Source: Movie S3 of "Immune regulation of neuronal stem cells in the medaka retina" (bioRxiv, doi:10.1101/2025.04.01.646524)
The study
The authors work on the retina of the medaka fish (Oryzias latipes), which grows throughout life from stem cells in the ciliary marginal zone, a ring at the edge of the optic cup. They use fluorescent reporter lines, live imaging and mutants to ask whether and how microglia, the resident macrophages of the nervous system, affect these stem cells.

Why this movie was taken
It is part of the basic description of the two cell populations in the living retina. It shows an embryonic-stage retina imaged in vivo; no mutation or injury is mentioned. Green is cxcr3a::GFP, a macrophage reporter marking microglia. Magenta is ccl25b::H2B-RFP, a histone-coupled red protein marking nuclei of retinal stem cells. The grey background is not explained. Single panel; no structure is labelled. The stated interval is 5 min 24 s; the printed clock, read as hours:minutes, runs from 00:00 to 01:55. Scale bar 20 µm.

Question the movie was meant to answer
Where are the green cells and magenta nuclei, and how does each behave relative to the other over time?

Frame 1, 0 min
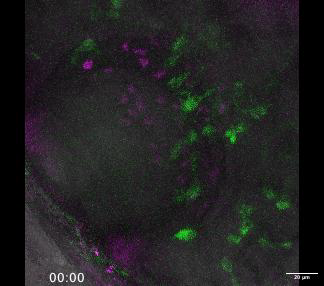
The growing edge of the medaka eye brings together two cell populations of different origin. Retinal stem cells sit in the ciliary marginal zone, the ring where the retina meets the lens, and divide to add neurons and glia throughout life. Microglia are immigrants: in other fish they descend from early macrophages that enter the embryonic eye, then patrol it with motile processes and engulf dying cells. The movie asks whether these patrolling cells mix with the stem cells and whether either changes position over two hours.

At the start, microglia expressing the cxcr3a reporter lie scattered around a rounded, nearly cell-free area, probably the lens, and through the tissue beyond. Their shapes already suggest different activities: one beside the lens is compact and spindle-like, while another higher up has a thick body with an extended process, as a probing cell would. Nuclei carrying ccl25b-driven H2B-RFP cluster mainly along the upper lens margin, fitting the stem-cell niche, with fainter ones nearby. The histone tag shows only nuclei and can persist in daughters, so dim ones may be deeper or already differentiating. Several microglia sit within a cell's width of labelled nuclei, but one projected view cannot prove contact. The broad, hazy patches in the nuclear channel are too large for nuclei and are probably background.

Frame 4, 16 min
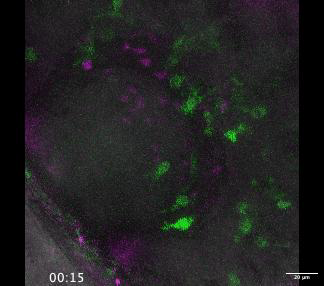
Microglia migrate past stem-cell nuclei that stay put. The ccl25b-labelled nuclei along the upper lens margin barely shift in 15 minutes, so drift of the eye cannot explain the microglial movement. The most mobile microglia, beside the lens, begins as an uneven, drawn-out signal, gathers into an elongated body by 10 min and then shortens to an oval about 15 µm from its start, nearly all of it after 5 min (roughly 1.5 µm/min). A second body just behind it disappears by 10 min and may have flowed into it. Probably actin pushes a process forward and myosin contraction pulls the body after it.

Near the lower lens margin, the brightest microglia moves only several micrometres, then between 10 and 16 min extends a process along the margin. Its compact starting shape was therefore a passing state, not a distinct activity as I suggested. A branched neighbour draws in its arms and shifts toward it, while others reshape nearly in place. The microglia nearest the brightest nucleus now appears to abut it, but the nucleus neither moves nor changes shape, so engulfment is not evident.

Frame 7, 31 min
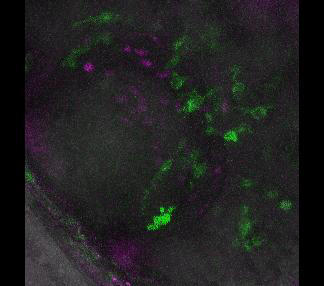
The microglia continue to combine probing with whole-body movement, while the labelled stem-cell nuclei hold their places. The brightest microglia, at the lower lens margin, shortens its process by 21 min, extends a longer one by 26 min, and then moves its body the same way with a ragged rear. It gains roughly 14 µm in 15 min, consistent with protrusion followed by contraction at the back.

The microglia beside the lens, the fastest earlier, instead stretches to about 40 µm by 26 min, then gathers its body near where it began, so long extension can serve probing without travel. Between them, the neighbour that had approached the brightest microglia apparently reverses: a faint strand runs from it, and by 31 min a body lies about 20 µm back along that line. A second cell coming into focus could look similar.

The microglia abutting the brightest nucleus stretches away along the margin, leaving that nucleus intact. This favours brief passing contact, or mere overlap in projection, over engulfment.

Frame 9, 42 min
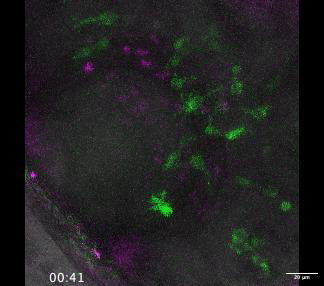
The microglia change direction as well as position, while the ccl25b-labelled nuclei along the upper lens margin stay put. The brightest microglia abandons its long axis, rounds up by 37 min and by 42 min sends several short processes toward the lens, roughly at right angles to that former axis. This fits loss of one actin-rich front and assembly of another; what redirects it is unknown. Its neighbour shifts a few micrometres farther away and trails a thin strand of up to 20 µm back toward where its body had been, which supports retraction over a second cell coming into focus.

The microglia beside the lens loses the process it had sent toward the bright cell but keeps a thin one of nearly 20 µm on the opposite side. Its body edges about 5 µm toward that remaining process, so it may be a probe that is starting to pull the cell along. Farther out, a compact microglia lengthens between 37 and 42 min along its earlier dim process, as if its body flowed into it.

The microglia near the brightest nucleus retracts its far end and leaves that nucleus unchanged. Flashes at the eye's outer edge are probably surface reflection or autofluorescence, not migrating stem cells.

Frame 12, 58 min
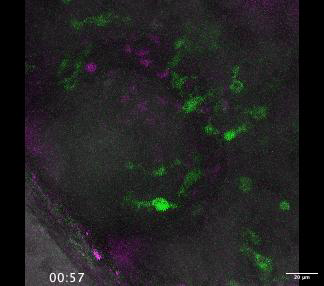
The microglia at the lower lens margin now mostly survey in place, and the direction of their probing changes faster than their position. The brightest one keeps its body within a few micrometres yet rebuilds its arms in every frame: its short lensward processes give way to a single curved arm by 47 min, then new arms at 52 min, one of which reaches the microglia beside the lens in projection, and finally two opposed processes spanning about 35 µm. Such turnover probably reflects local actin assembly and retraction, letting one cell sample a wide area.

Its retreating neighbour turns back, coming about 8 µm closer and putting out thin arms on both sides. The microglia beside the lens withdraws its long thin process by 47 min, and its body then moves roughly 9 µm away from that side, so the process was a probe that did not lead to travel.

Near the brightest ccl25b-labelled nucleus, microglial signal slides past along the margin, coming against the nucleus at 47 min, and by 58 min separates into several strands, from one branched cell or two. The nucleus stays intact and nearly fixed, again without sign of engulfment.

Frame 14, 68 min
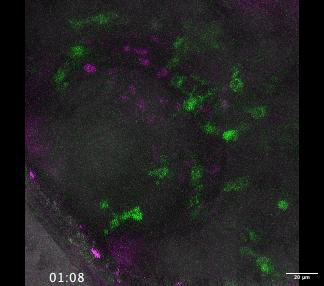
Microglia close in on the brightest ccl25b-labelled stem-cell nucleus, and the nucleus changes shape. At 63 min the strands merge into a hazy mass that meets the nucleus on the side away from the lens. The nucleus, nearly round until 47 min, is now about 1.5 times longer along the lens margin than across it. By 68 min the mass has resolved into two compact bodies about 20 µm apart, which favours two microglia, and the nucleus remains whole, in place and still flattened. The microglia may press on it or form an incomplete cup; zebrafish brain microglia make cups that can be aborted (PMC9674339). Overlap in depth with a nucleus changing shape on its own would look similar. No nuclear fragment is seen inside a microglia.

The brightest microglia switches from surveying to travelling. Of its opposed processes, the one facing away from the eye's outer edge disappears by 63 min, while the other side carries a single process of about 27 µm. By 68 min the body has followed it, covering roughly 17 µm in 11 min (about 1.6 µm/min). One front probably outcompetes the other, then contraction draws the body along. A small separate spot nearby could be a branch tip or another cell. The microglia beside the lens stays put, so the gap between them widens because the bright cell leaves.

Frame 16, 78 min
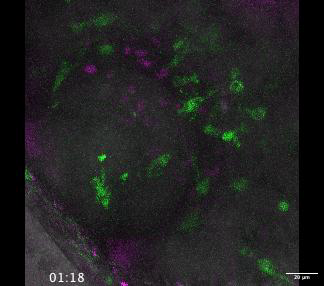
The brightest microglia turns sharply, so its 68-min polarity was short-lived. By 73 min its body is still moving away from its old station, but its front already points toward the lens, and by 78 min it heads lensward, ending about 26 µm from its 68-min position (roughly 2.5 µm/min) after a turn of some 80°. Two small signals advance ahead of it; they are probably tips of branches too thin or out of plane to follow, though separate cells remain possible. It now overlies the lens in projection, which does not show that it entered the lens.

The microglia that lay beside the lens, now its nearest neighbour, throws out a thin arm over 20 µm long, then replaces it with one in another direction. Behind it, the other microglia at the lens margin resolves into two bodies about 24 µm apart, more likely overlapping cells separating than a division.

Near the brightest ccl25b-labelled nucleus, one microglia extends past it, then its body follows, moving about 18 µm toward the next labelled cluster, while the other stretches into a spindle. The nuclei stay within a micrometre or so, so microglia cross the niche without visibly displacing its stem cells. The brightest nucleus is still flattened at 78 min, when no microglial body lies within about 10 µm, so its shape does not depend only on a cell pressing on it at that moment.

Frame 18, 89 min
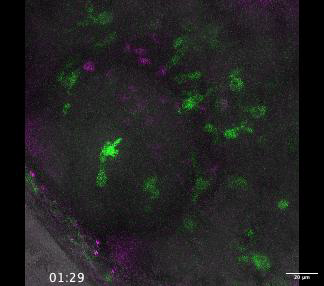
The brightest microglia moves by flowing into its own leading process. At 78 min a small bright spot lay ahead of the body; by 84 min one continuous rod of about 35 µm spans both, supporting that spot as a branch tip rather than another cell. By 89 min most signal has gathered at the front, which sends out a new arm, while a thin neck still links it to a dimmer rear bulb. The main mass has advanced about 25 µm (roughly 2.3 µm/min), probably because the front anchors before rear contraction finishes. The second spot has vanished, by retraction or leaving focus.

Its neighbour moves about 15 µm in another direction, first leaving a trailing arm and then withdrawing it, so these two share no obvious common target.

Near the brightest ccl25b-labelled nucleus, the spindle-shaped microglia becomes compact and then branched. The microglia beyond it dims and elongates, probably leaving the focal plane. The nuclei keep their arrangement, shifting together by only 1–2 µm, probably slight tissue drift, and the brightest one, still flattened at 84 min, is closer to round by 89 min.

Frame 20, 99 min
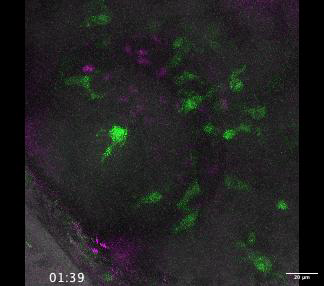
The brightest microglia finishes the move it began by 89 min: the rear catches up with the front. By 94 min its rear bulb and neck have been drawn into a tapered body, and by 99 min most of the cell is a rounded mass with a thin tail, about 11 µm ahead of its 89-min position. Most of that advance came in the first 5 min, so rear contraction probably continued as the front stalled.

Its neighbour and the microglia beside the lens send arms toward each other, nearly bridging the gap at 94 min, then separate by 99 min, the neighbour with a process pointing the opposite way. Brief contact followed by repulsion is possible, but overlapping arms at different depths could look the same.

The microglia near the brightest ccl25b-labelled nucleus shifts about 10 µm and spreads branches along its lensward side, within about 4 µm of the nuclear centre by 99 min. The nucleus flattens again, to about 1.6 times longer along the margin than across it, as it did when microglia met its other side at 63 min. Pressing by the microglia would explain both episodes, but the movie does not show force or contact, and the nucleus remains whole and in place. The microglia beyond it almost vanishes, supporting loss from focus.

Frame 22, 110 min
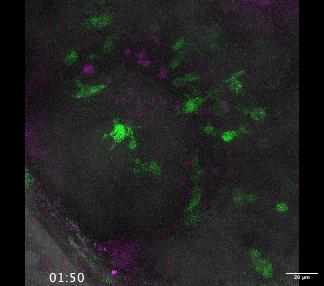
The brightest microglia stops travelling and returns to surveying. Its body stays within about 2 µm while the trailing tail thins, a side arm swells by 105 min, and by 110 min at least four short processes radiate in different directions, one with a bulbous tip. A single dominant front has probably given way to several competing ones.

Its neighbour now does the travelling, covering about 18 µm in 11 min (1.7 µm/min) over the lens in projection. It branches toward the bright cell, leaving roughly 5 µm between their arms. My 89-min point about no common target is therefore weaker, though one approach does not prove attraction. The two microglia beside the lens align into one strand of nearly 40 µm, probably by overlapping.

Near the brightest ccl25b-labelled nucleus, one microglia shifts lensward and elongates, while another appears about 13 µm away on the opposite side, probably entering focus. The nucleus is close to round again, so its earlier flattening was not lasting damage, and the stem-cell nuclei keep their arrangement.

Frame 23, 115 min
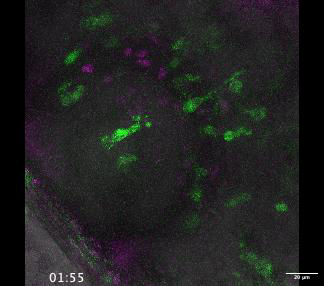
The brightest microglia changes from many-sided probing to a single axis without moving. Its body stays within about 1 µm, but the radiating arms, including the bulbous one facing its neighbour, give way to a two-ended shape about 30 µm long with small spots off one end, probably branch tips. The neighbour travels about 14 µm (roughly 2.7 µm/min) and passes alongside, a few micrometres away. The bright cell's new axis does not point at it, which weakens the case for mutual attraction.

Near the brightest ccl25b-labelled nucleus, one microglia shifts about 11 µm and curls around a dark hollow about 6 µm across. This could be a cup around unlabelled material or just curved arms; the nucleus lies outside it, unchanged. The strand beside the lens breaks into three patches, consistent with overlapping cells.

Over nearly two hours, then, microglia repeatedly pass close to stem-cell nuclei that keep their arrangement, with no evident engulfment. Whether they exchange signals cannot be seen here.

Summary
Two populations with opposite behaviours share the growing margin of the medaka retina. Stem-cell nuclei marked by ccl25b::H2B-RFP held a stable arrangement, with the clearest ones drifting only about 1–3 µm in 115 min. Microglia marked by cxcr3a::GFP moved among and past them, alternating between probing in place and travelling. In travel, a single process formed and the body followed, probably through actin-driven protrusion and rear contraction.

The brightest microglia shows this best. It sent several short processes lensward at 42 min, ran toward the eye's outer edge by 68 min, then turned sharply and crossed the lens in projection at up to about 2.5 µm/min. It was rounded with a tail at 99 min, stopped travelling, and was two-ended at 115 min, roughly 75 µm from its start. Others, farther from the lens, mostly reshaped in place. Microglia near the brightest stem-cell nucleus came and went without visibly engulfing it. The closest encounter was at 63 min, when a microglial mass met the nucleus and the nucleus became flattened along the lens margin. It was nearly round again by 89 min, flattened again at 99 min with microglia on its lensward side, then recovered.

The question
The movie answers this partly. Microglia lie around the presumed lens, beyond it and sometimes over it. The clearest stem-cell nuclei cluster along the upper lens margin, with fainter ones elsewhere (0 min). Comparing 0, 42, 63, 99 and 115 min shows clearly that some microglia relocate while the nuclei stay in place. Around the brightest nucleus, microglial bodies lie at different positions in each of these frames, so encounters look brief and repeated. Contact is likely at 63 min but not established, because depth is unknown and the reporter shows only the nuclei, not the stem cells' membranes. No completed engulfment was evident. Signalling, or any effect on division, cannot be judged.

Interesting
The brightest nucleus flattens to about 1.5 times longer than wide at 63 min and again at 99 min, both times with microglia against it. Pressing, or an attempted cup that is given up, could explain this; zebrafish brain microglia do abort such cups (PMC9674339). Against a simple push, it stayed round beside a microglia at 16–21 min and stayed flattened at 78–84 min with none adjacent. Confidence in the shape change is fair, in its cause low. Membrane labels in both cells and fast z-stacks would test it.

Microglia differ in mobility. A cell beyond the upper lens margin keeps its body within a few micrometres from 0 to 115 min while its process shortens and regrows; the brightest one travels far. This could reflect resident versus roaming states, or different tissue layers. The difference is clear, its cause unknown. Longer volumetric tracking with layer markers would test it.

The brightest microglia crosses the lens area in projection (73–115 min). It may crawl on the lens surface or in the space beneath, where microglial precursors gather in zebrafish embryos before entering the retina (PMC8651297), or be a macrophage outside the retina. The path is clear, its depth is not. Z-stacks with lens-capsule and vessel markers would place it.

At 115 min, a microglia near the niche curls around a dark hollow about 6 µm wide. This could be a phagocytic cup around an unlabelled dying cell, or merely curved arms. Confidence is low, from one frame. A dying-cell label with a phagosome reporter, imaged faster, would distinguish them.

